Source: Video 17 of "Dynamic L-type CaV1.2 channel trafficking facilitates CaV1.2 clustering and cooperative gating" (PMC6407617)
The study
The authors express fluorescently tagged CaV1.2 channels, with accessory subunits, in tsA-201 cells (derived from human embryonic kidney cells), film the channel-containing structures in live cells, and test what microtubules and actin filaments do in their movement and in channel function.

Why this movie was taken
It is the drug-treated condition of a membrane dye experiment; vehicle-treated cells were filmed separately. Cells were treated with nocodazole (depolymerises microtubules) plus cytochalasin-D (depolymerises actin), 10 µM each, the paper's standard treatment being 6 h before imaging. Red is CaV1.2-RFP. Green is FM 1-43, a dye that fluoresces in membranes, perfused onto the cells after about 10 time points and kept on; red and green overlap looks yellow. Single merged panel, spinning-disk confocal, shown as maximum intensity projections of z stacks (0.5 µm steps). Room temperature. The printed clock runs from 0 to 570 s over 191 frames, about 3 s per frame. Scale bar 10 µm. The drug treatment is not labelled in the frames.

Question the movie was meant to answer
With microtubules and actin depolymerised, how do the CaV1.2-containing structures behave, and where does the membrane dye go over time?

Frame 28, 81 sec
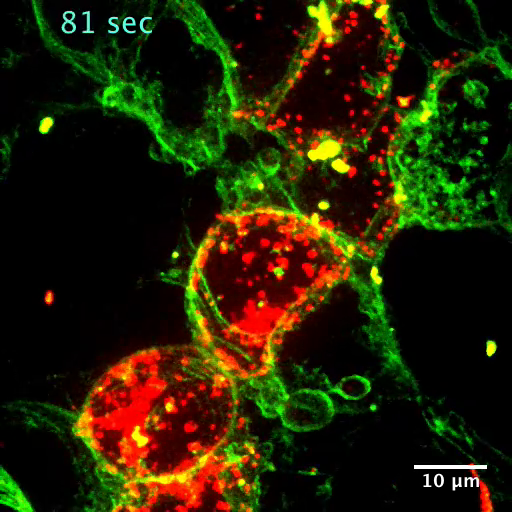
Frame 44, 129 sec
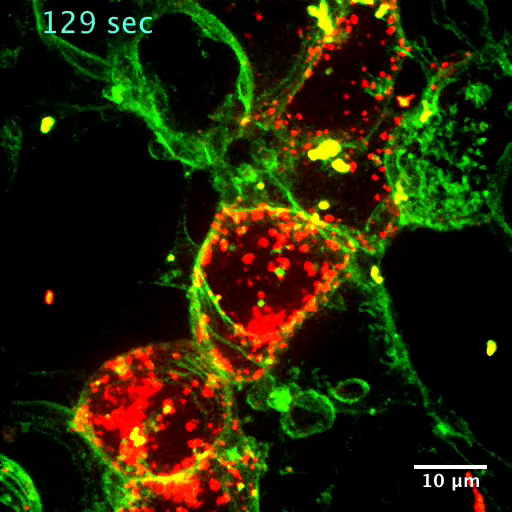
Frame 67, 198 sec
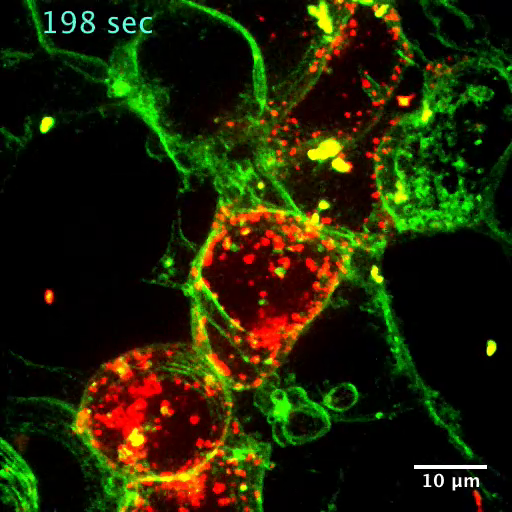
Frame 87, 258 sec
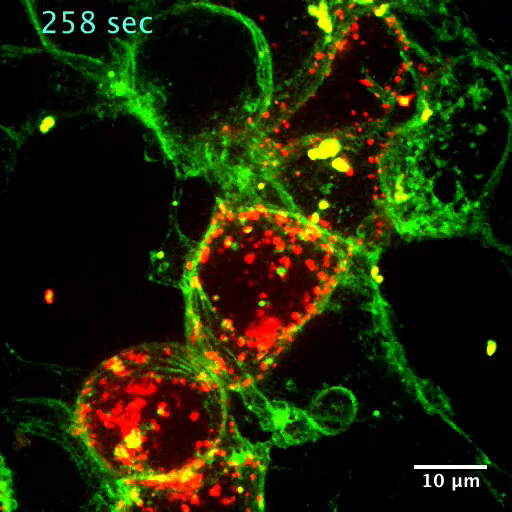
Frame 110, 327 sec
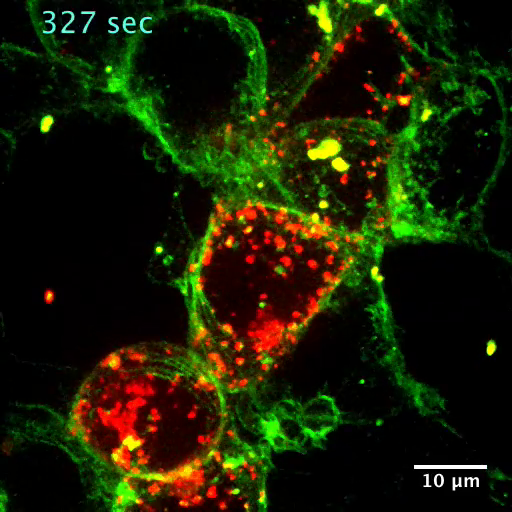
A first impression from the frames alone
Blebs exchange volume in sequence and reinflate fast after actin-depolymerising treatment, yet contain almost no CaV1.2. Seen: one dye-lined ring shrinks as its neighbour swells to about 258 s. That neighbour crumples by about 327 s, another ring balloons within about 6 s near 333-339 s, and all are tufts by 390 s. Almost no CaV1.2 puncta enter. Established: bleb growth needs pressurised fluid, usually from actomyosin contraction, and blebs normally retract by rebuilding a cortex. Inference: pressure persists from residual actomyosin, osmotic swelling or transfer between connected blebs. Without a cortex they fold up instead of retracting. Channel exclusion could mean scarce or anchored surface channels, or simply that a non-expressing cell owns the blebs.

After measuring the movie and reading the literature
Two touching cell blisters appear to trade contents
In one cluster of membrane blisters on drug-treated cells, one blister shrank while its neighbour grew by a similar estimated volume over roughly a minute, as if fluid passed between them, although no fluid was tracked and two other neighbouring pairs matched only loosely or not at all.

No fluid tracer, actin probe, raw stack or second treated movie with dye exists here, so connection, force and drug effect are untested. What follows concerns one cluster in one movie.

Beside two rounded CaV1.2-expressing cells treated with nocodazole and cytochalasin-D sits a group of dye-lined blebs. The first reader said they trade volume, one reinflates fast, and they hold almost no channel. Those appearances are in the pixels.

The clearest event joins two neighbours. The near bleb shrinks from 31 to about 10 um2 in projection while the far one grows from about 9 to 31 um2, mostly between frames 72 and 96. Half-change times agree within one frame. Treated as spheres, the pair holds 148-154 um3 before and 149-154 um3 after. The raw correlation of -0.97 is inflated by slow trends (shifted copies reach -0.82), but independent five-frame steps oppose each other (r = -0.77, n = 14). The far bleb has a neck pointing at its partner.

Several measurements cut the other way. The near bleb loses area over frames 45-69 with little gain by its partner, and the sum dips to about 120 um3. The exchange slope is -1.26, not -1, and the shrunken bleb's area is partly crumpled membrane. The far bleb later loses about 75 um3 with no measured recipient. The late lower bleb inflates mostly within 6-9 s but gains about twice what the far bleb then loses. An earlier pair opposes, with loose contours. So one of three pairs is near-balanced, and a chain of exchanges is not established.

I favour fluid moving between two joined chambers; independent cycles drawing on a shared cell body are a fair rival. The larger emptying into the smaller needs unequal tension or squeezing, of unknown source. That they fold for lack of a cortex is not tested.

Channel poverty is probably ownership. No puncta were counted in three rings over nine sampled frames, against 12-21 in a box on the neighbouring red cell, and well-inflated rings have haze slightly above green-only cells. Faint puncta at the base before dye suggest weak expression or overlap; exclusion is not shown.

Two vehicle movies with dye lack such blebs. The passages read are silent on them; Fig. 6B includes unmarked outlines at the site, and its 21 min axis disagrees with the clock, so speeds are provisional. Bleb growth balanced by retraction elsewhere at constant volume is known (PMC6391022). What remains is a single instance of known bleb physics.

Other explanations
1. Independent bleb cycles sharing a cell-body reservoir (one retracts, another expands). Predicts opposite changes too; fits D's excess and B's later unmatched loss. The neck and matched totals favour direct exchange without proving it. About 30%.
2. Focus or projection artefact. Against: maximum z projection, rings deform and crumple while the nearby bead and fibre stay visible. Raw stacks unavailable. About 5%.
3. Tracker passing from A to B. Against: both rings drawn separately in the same checked frames. Under 5%.
4. Osmotic swelling, dye toxicity or photodamage as driver. Z, A and B are present in the first clearly dyed frame (17), so dye is unlikely to have created them, though perfusion had begun. Late collapse by toxicity remains open: whole-field green falls from about 36 to 14. Two vehicle dye movies lack such blebs.
5. True exclusion of CaV1.2 from blebs of an expressing cell. For: red cells within a few um and faint pre-dye puncta at the base. Against: ring haze close to green-only cells; other ring clusters seen lie on green-only cells, by eye, not counted. About 30%.

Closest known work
Nearest opened: PMC6391022 (passages). Zebrafish germ cells: bleb inflation goes with cytoplasm inflow, total volume constant, other parts of the cell retract to compensate. Same: growth of one protrusion paid for by loss elsewhere. Left as new: one near-balanced bleb-to-bleb pair in drug-treated tsA-201 cells, with no proof of a connection.
PMC4632591 (opened by search terms): model of bleb retraction by cortex and membrane; no text on drugs or neighbouring blebs returned.
Abstracts only: PMC5709380, PMC3989058, PMC12139798, PMC9944300 (bleb or inverse-bleb mechanics), PMC7339229 and PMC2808253 (blebbing after microtubule-depolymerising drugs).
PMC2242777 and PMC2765453, recalled as classic bleb-mechanics papers, could not be opened: untested leads, so prior report of bleb-to-bleb exchange is not ruled out.

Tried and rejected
D filled from B: amounts do not match. Lead or lag: smoothed derivatives are strongest with B leading by 3 frames (r = -0.90 against -0.80 at zero lag), but half-times differ by 0.5 frame, so no ordering is claimed. Raw r = -0.97 as sufficient: rejected, shifted copies reach -0.82. Post-dye red outlines of rings as CaV1.2: rejected, they follow green and appear with dye. 'Zero channels': rejected because of faint pre-dye puncta. Dye as creator of the blebs: unlikely. Z/A contours after frame 25: discarded, A contour cuts across the ring. One script stopped on a missing key after giving the output used. Searches for bleb-to-bleb volume transfer gave no direct match; weak evidence, as only open titles and abstracts are searched.

